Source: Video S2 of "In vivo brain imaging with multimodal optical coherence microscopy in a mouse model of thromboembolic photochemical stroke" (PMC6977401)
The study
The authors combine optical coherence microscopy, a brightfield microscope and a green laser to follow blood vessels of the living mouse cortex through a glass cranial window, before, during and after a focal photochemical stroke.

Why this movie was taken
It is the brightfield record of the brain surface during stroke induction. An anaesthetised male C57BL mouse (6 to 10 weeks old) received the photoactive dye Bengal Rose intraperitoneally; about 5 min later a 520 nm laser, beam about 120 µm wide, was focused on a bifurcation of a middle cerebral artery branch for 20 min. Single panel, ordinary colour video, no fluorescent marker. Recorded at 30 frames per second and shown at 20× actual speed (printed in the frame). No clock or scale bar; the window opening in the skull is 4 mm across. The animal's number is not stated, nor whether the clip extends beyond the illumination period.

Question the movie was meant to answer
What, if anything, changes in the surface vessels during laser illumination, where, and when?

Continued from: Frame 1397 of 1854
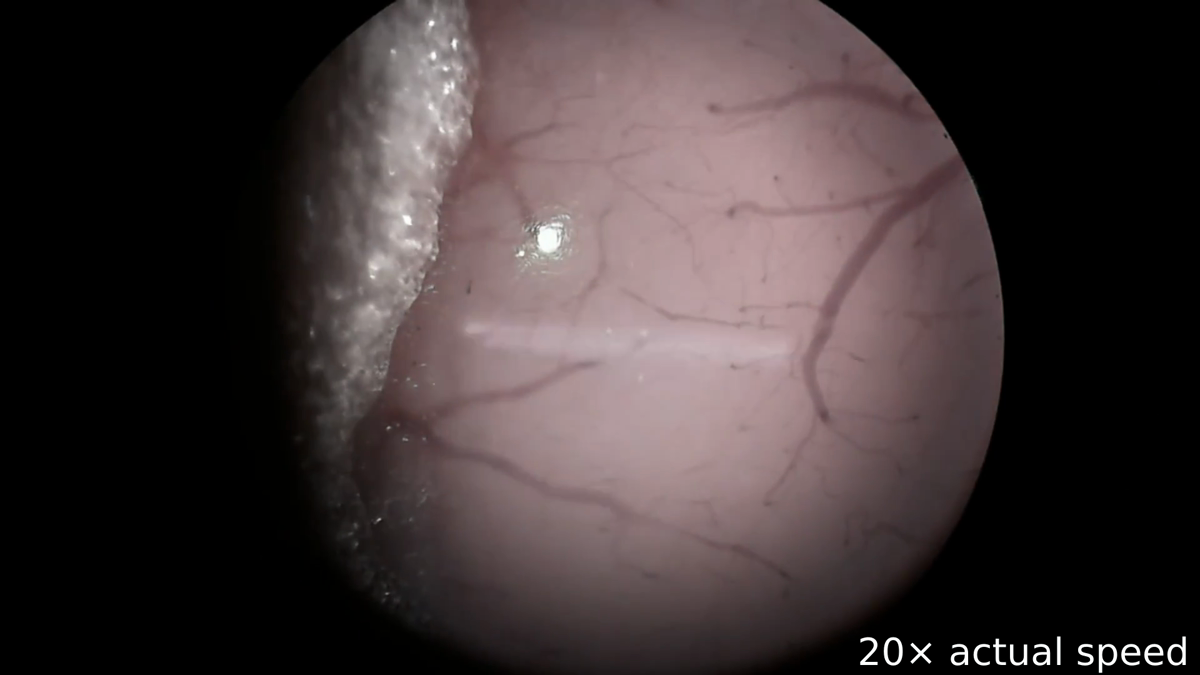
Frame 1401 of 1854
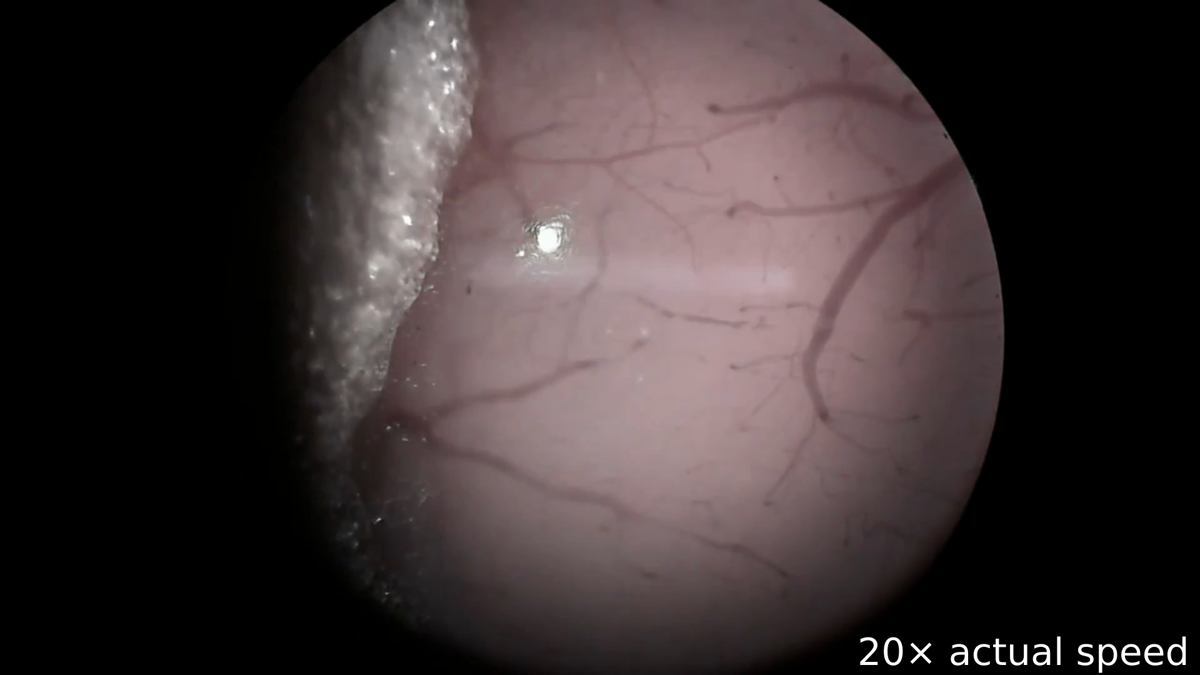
The artery above the lesion reperfuses within about three seconds, showing that its near-disappearance was reversible and not a clot spreading from the laser site. Its thread thickens into a continuous red trunk from the skull edge toward the upper vein, side branches fill, and the surrounding cortex turns pinker. Most of this happens in the first half of the interval. Filling this abrupt over such a length looks more like blood rushing in once an upstream constriction yields or pressure recovers than a slow wave of relaxation along the wall. Small vessels beyond the large vein also regain blood, so recovery reaches another territory.

The injured tree does not share it. The fork and lower daughter stay without a clear blood column even where the OCM streak has moved off, and the lower cortex remains pale. The upper daughter's detached blood thread shifts slightly farther outward, its near end still unsupplied. This fits a persistent block at the lesion, probably with lingering constriction, although the reopened branch descending toward this daughter could yet provide collateral flow.

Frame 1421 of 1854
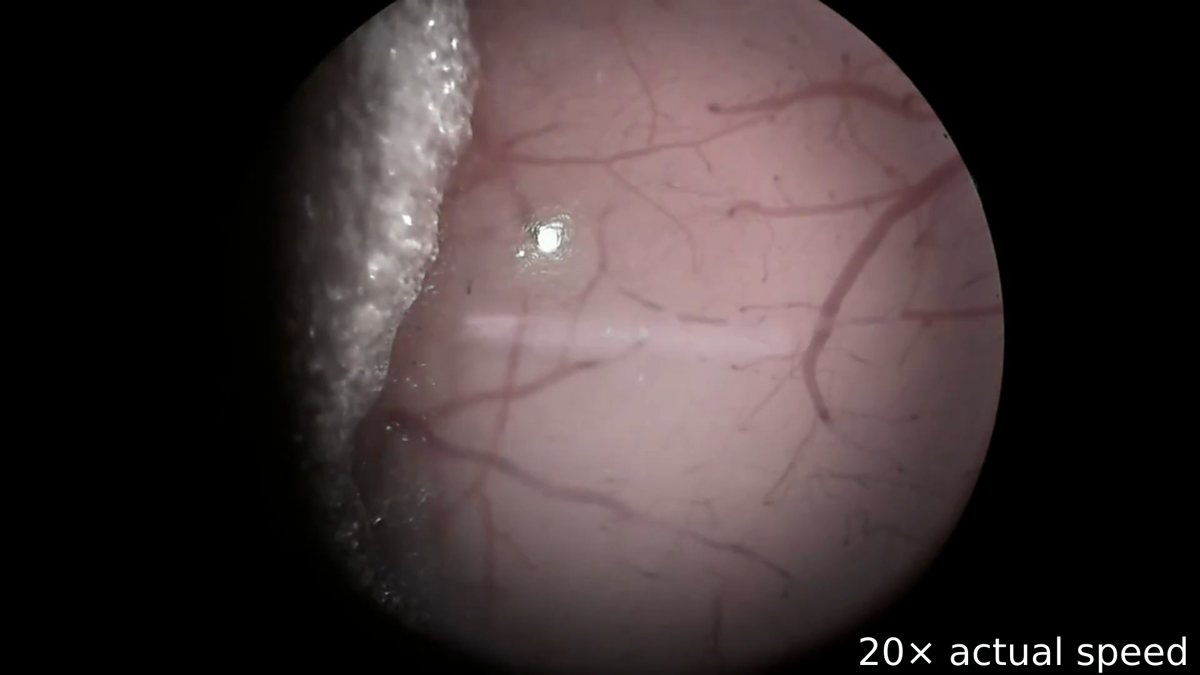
Arterial recovery now reaches the skull-edge and far-side territories, in abrupt steps over about 13 seconds. The skull-edge branch, which runs from the lesion across both lower veins, shows no clear blood column at first, then refills within about three to five seconds. Its lesion end fills first, as a thin dark column, and the stretch beyond the lower vein follows. So some blood probably still passes the lesion into this branch, or enters it from a small vessel hidden by the glare. It lags the artery above the lesion by about 10 seconds, suggesting that different territories release their constriction at different times, though returning pressure could do the same.

Beyond the large vein, an artery in line with the upper daughter reddens and lengthens toward it. In the last few seconds the daughter's blood, now split in two, drifts slightly back toward the fork, reversing its earlier outward slide. That fits collaterals pushing blood backward into the blocked tree. The fork and most of the lower daughter remain empty, so recovery of the injured tree is still partial.

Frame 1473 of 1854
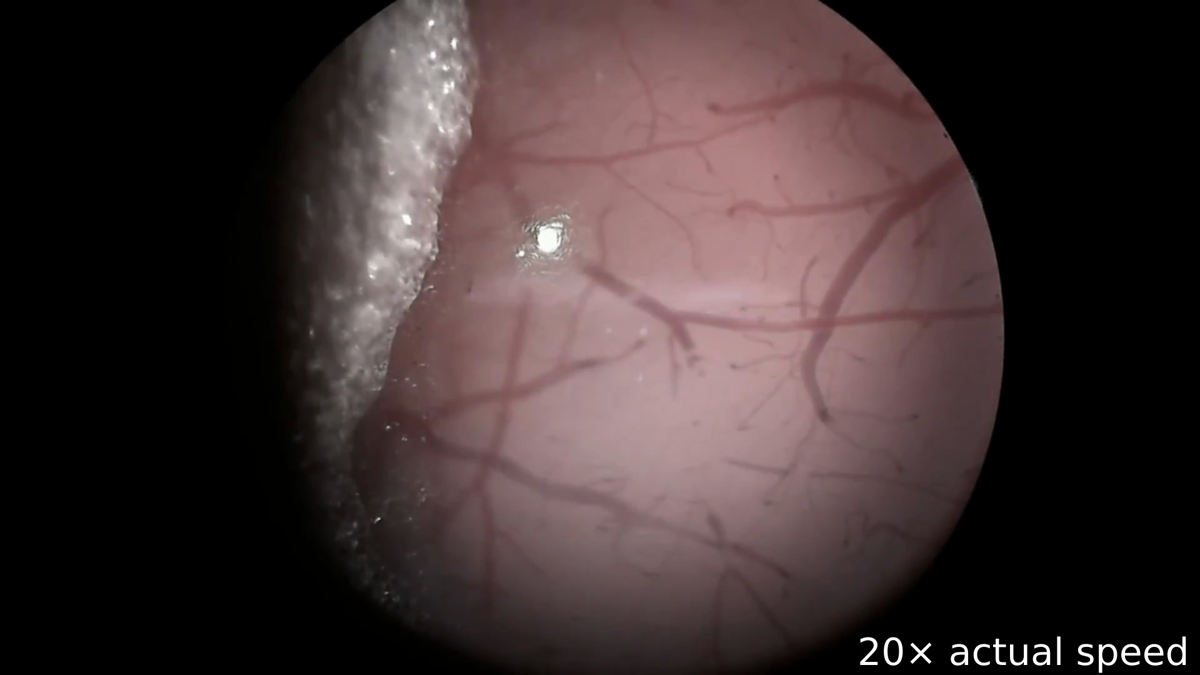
Collaterals now refill the injured arterial tree backward, so the emptied upper daughter, fork and distal trunk are not filled with clot. Blood from the artery beyond the large vein runs inward along the upper daughter, nearing the fork within about 6 seconds and reaching the edge of the laser spot within about 11. There the column appears to end blindly, which fits a persistent block between the lesion and this trunk, although glare hides it.

At the fork, this blood turns outward into the lower daughter, where a loose fragment moves ahead of it. The new column stalls in a short, ragged stub, so the next stretch is probably still constricted. The lower daughter's far stretch also refills from beyond the lower vein, suggesting supply from other collaterals, but its leading end soon thins into dark fragments.

Over the last 20 seconds or so the stub shortens slightly. The trunk stays darker than the upper daughter, suggesting near-stagnant, deoxygenated blood in a dead end. A pale band in the trunk stays nearly put as the OCM streak moves, so it could be a platelet aggregate or trapped plasma. The lower cortex remains paler, suggesting incomplete reperfusion.

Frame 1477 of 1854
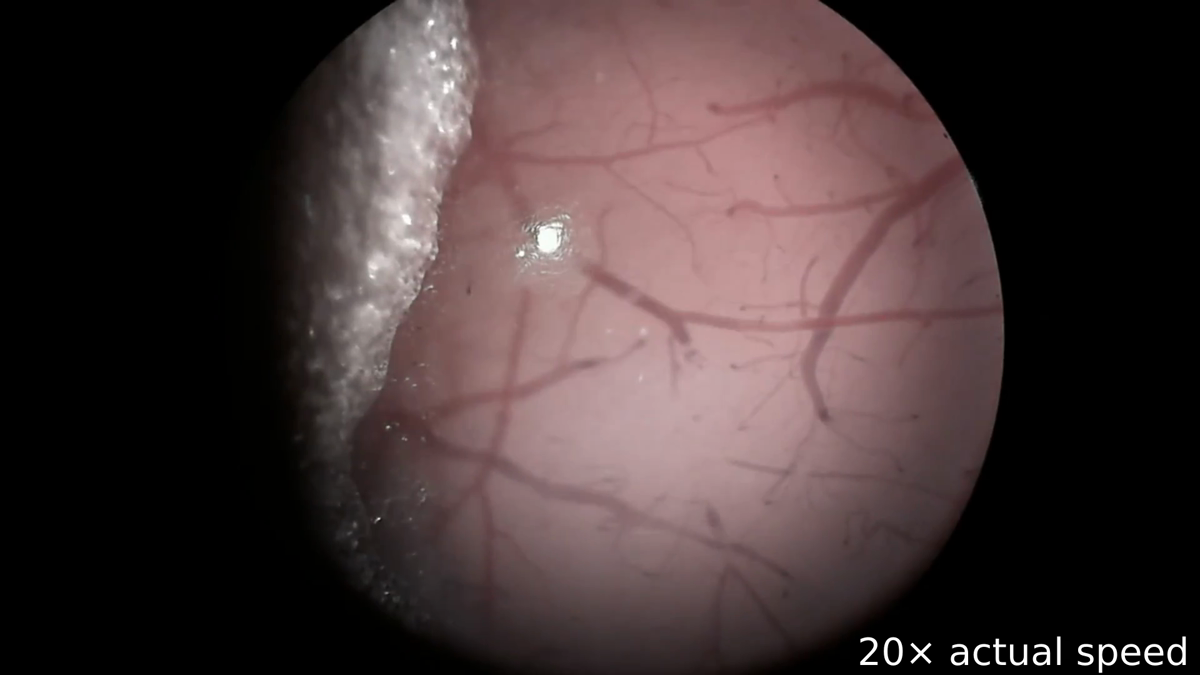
The backfilled arterial tree holds its pattern over these roughly three seconds, so collateral pressure is keeping the upper daughter, fork and trunk filled without visibly reopening the route through the lesion or extending the lower daughter's short stub. The blood column still ends beside the laser spot, and the stub still stops at a ragged end with pale and dark fragments just beyond it. The stub may draw back very slightly toward the fork, but the shift is too small to show reversed flow.

The pale band in the trunk stays in place now that the OCM streak has left, confirming a real gap in the red-cell column. It looks less white, so the streak probably exaggerated it. Its fixed position fits a wall-attached platelet aggregate, or plasma trapped in nearly still blood. The cortex looks slightly pinker overall, but camera adjustment could contribute, and the lower cortex remains paler, so reperfusion still seems incomplete.

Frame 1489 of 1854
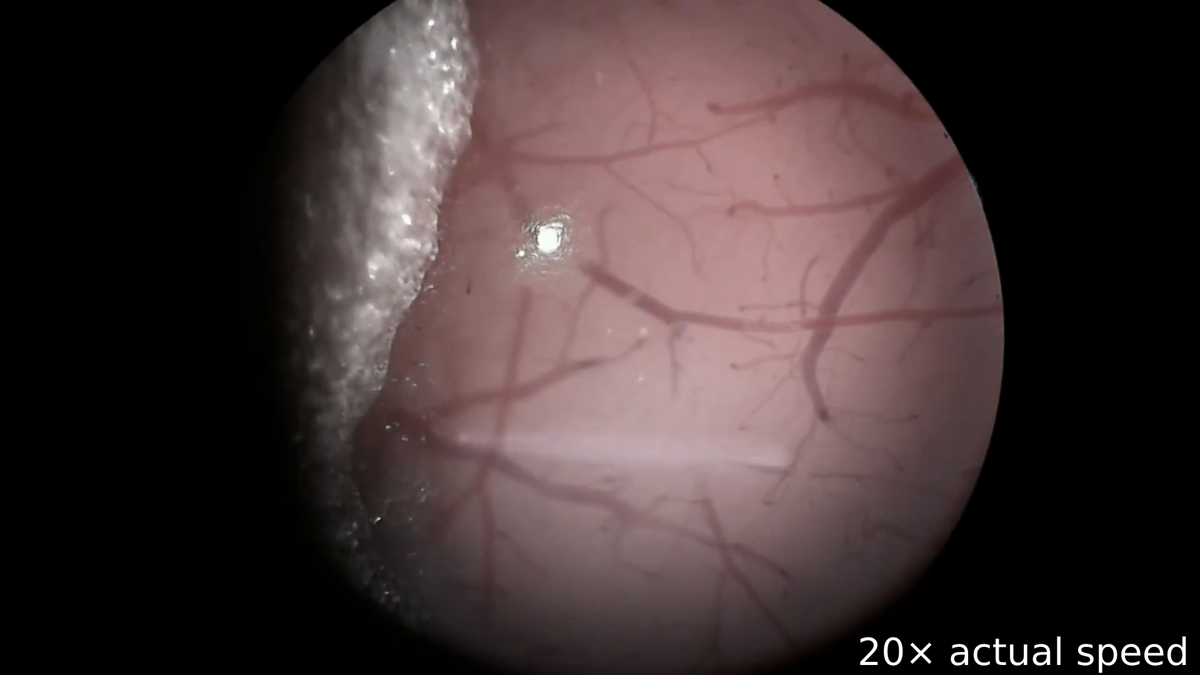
The backfilled tree starts losing ground at the fork while its far end gains blood, all within about eight seconds. The lower daughter's ragged stub shortens steadily, then withdraws into the fork in the last two or three seconds, leaving at most a faint trace, so the slight retreat I hesitated over was probably part of this. Its wall is probably constricting toward the fork and squeezing blood back, though a drop in collateral pressure could also empty it. The small neighbouring vessel stays filled.

In the lower cortex, a fragmented artery becomes a continuous column across the lower vein. It may be the lower daughter's distal continuation, refilled by collaterals. If so, this resembles the earlier closures, with distal filling as the gap moves toward the fork.

The upper daughter develops pale interruptions beside the crossing vein, possibly plasma, platelet aggregates or early narrowing. The trunk remains filled and its pale band stays essentially fixed, still favouring wall attachment or stagnant blood.

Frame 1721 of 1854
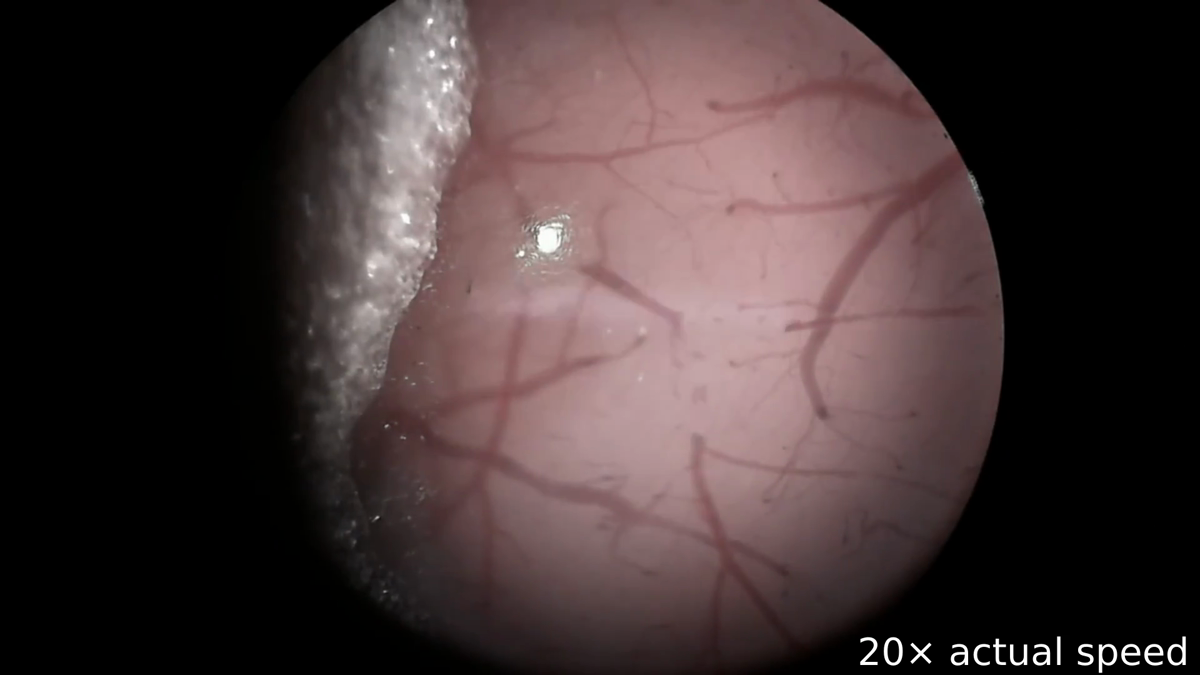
The injured arterial tree closes again around the fork and stays divided for about two and a half minutes. The fork empties within about three seconds, as the lower daughter refills from its far end up to the side branch, confirming that the distal artery is its continuation. The gap then spreads outward along the upper daughter, nearing the crossing vein only after more than a minute, while blood climbs the lower daughter toward the fork. This again fits a constriction moving through the fork, with collaterals filling behind it, though shifting collateral pressure could do the same.

The trunk stays full as a dark, probably stagnant column. Its pale band shifts toward the fork and is gone by about 100 seconds, so I was wrong to favour wall attachment; plasma or a loose aggregate fits better.

In the last 50 seconds or so the upper daughter's distal column breaks beyond the vein and thins. Only in the last five seconds does the lower daughter's column drop back to its branch, leaving fragments, as the trunk thins toward the fork. The descending branch above the lesion fades at its tip, and the cortex begins to pale from the window's far side, probably from renewed constriction. The presumed large veins hold their calibre.

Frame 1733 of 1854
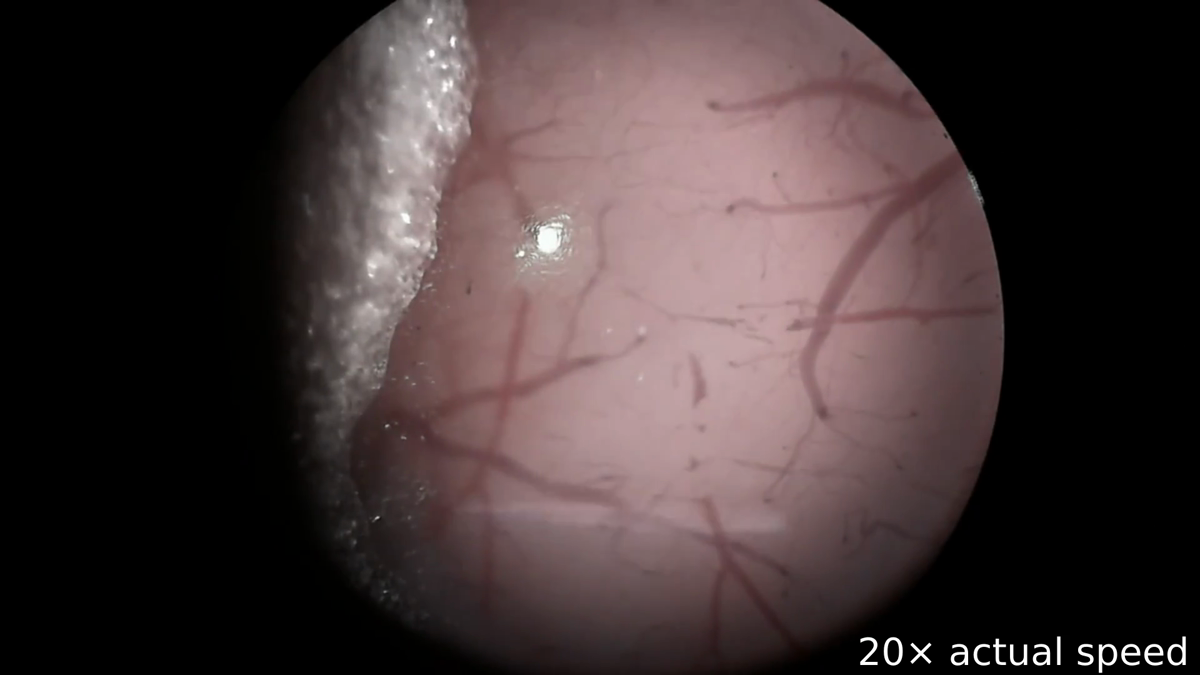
A second arterial collapse now strikes, about four minutes after the first, but mainly in the upper part of the window. The pallor that began on the far side crosses toward the skull edge, while the lower cortex, pale since the first collapse, hardly changes. The artery above the lesion shrinks to a broken thread within about eight seconds, so vessels outside the beam fail again and a growing local clot cannot be the whole cause. Beyond the vein, the upper daughter is already widening again, so recovery follows behind the moving pallor. This one-way band, at no more than about 8 mm/min, is within the reported range for spreading depolarisation [PMC5602748], which often recurs within minutes in rat photothrombosis [PMC7812510]; a uniform pressure dip fits less well.

The trunk's dark column thins and empties from its laser end, while a fine, ragged thread extends from the fork toward the crossing vein. This stagnant blood was therefore still fluid, probably squeezed outward. The lower daughter's distal column retreats toward the lower vein, and a dark piece appears above it and stays put, likely trapped between narrowed stretches.

The crossing venule stays visible as the trunk vanishes, supporting its separate identity. Large veins remain filled, while the skull-edge branch below the lesion is largely spared so far.

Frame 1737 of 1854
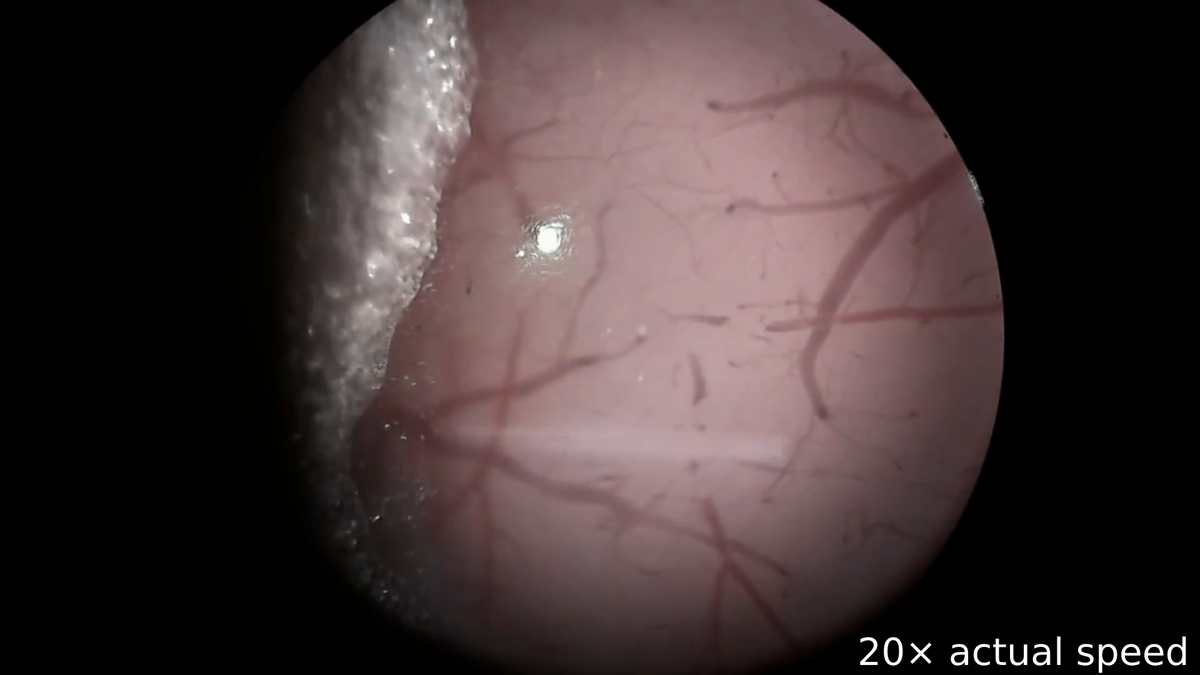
The second collapse becomes uneven within about three seconds, much as the first did: fine arteries above the lesion regain blood while the skull-edge branch below it, spared until now, begins to fail. The descending branch above the lesion reappears as a thin line toward the upper daughter, as if its narrowed supply is reopening. The skull-edge branch meanwhile thins and pales, and its lesion end draws back, outside the OCM streak. As in the first collapse, failure arrives there last and starts at the lesion end. That order favours repeated waves of constriction, probably driven by spreading depolarisation, over a uniform pressure fall, though unequal recovery from a pressure dip remains possible.

In the upper daughter, the stagnant thread loses its near end and gathers into a short, thicker column nearer the crossing vein, probably squeezed outward. The distal column, redder and probably collateral-fed, advances toward it, so blood approaches from both sides but a gap remains. The lower daughter's dark piece stays trapped, and the presumed large veins and crossing venule stay filled.

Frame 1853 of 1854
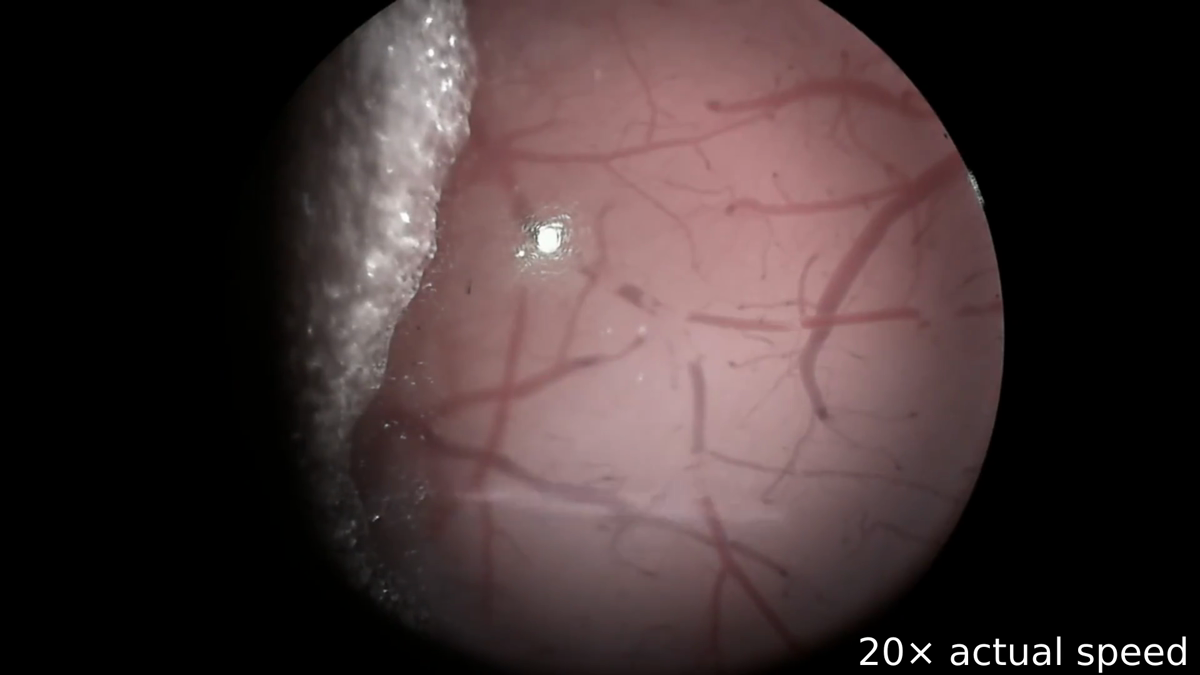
The second collapse reverses, and the reopened tree then constricts again, all in about 77 seconds. Within 13 seconds the artery above the lesion refills, and collateral blood runs back along the upper daughter into the fork and the end of the trunk, joined by a thin neck to the dark piece in the lower daughter. The skull-edge branch first empties farther, from its lesion end toward the lower vein; then a dark column reappears at the lesion end and extends along it, closing the gap by about 25 seconds. So this branch again refills from the lesion side, either past the injured wall or from a small hidden vessel.

By then the fork empties, stranding a dark piece of trunk, while blood climbs the lower daughter almost to the fork by about 50 seconds. That column finally darkens and detaches at both ends, and the upper daughter's column breaks beyond the vein. A gap moving through the fork and out along the upper daughter again favours travelling constriction, though shifting collateral pressure could contribute.

No blood column visibly joins the lesion to the trunk, consistent with a persistent clot on that side. The clip thus ends with unstable, probably collateral-fed perfusion, while the presumed large veins stay filled.

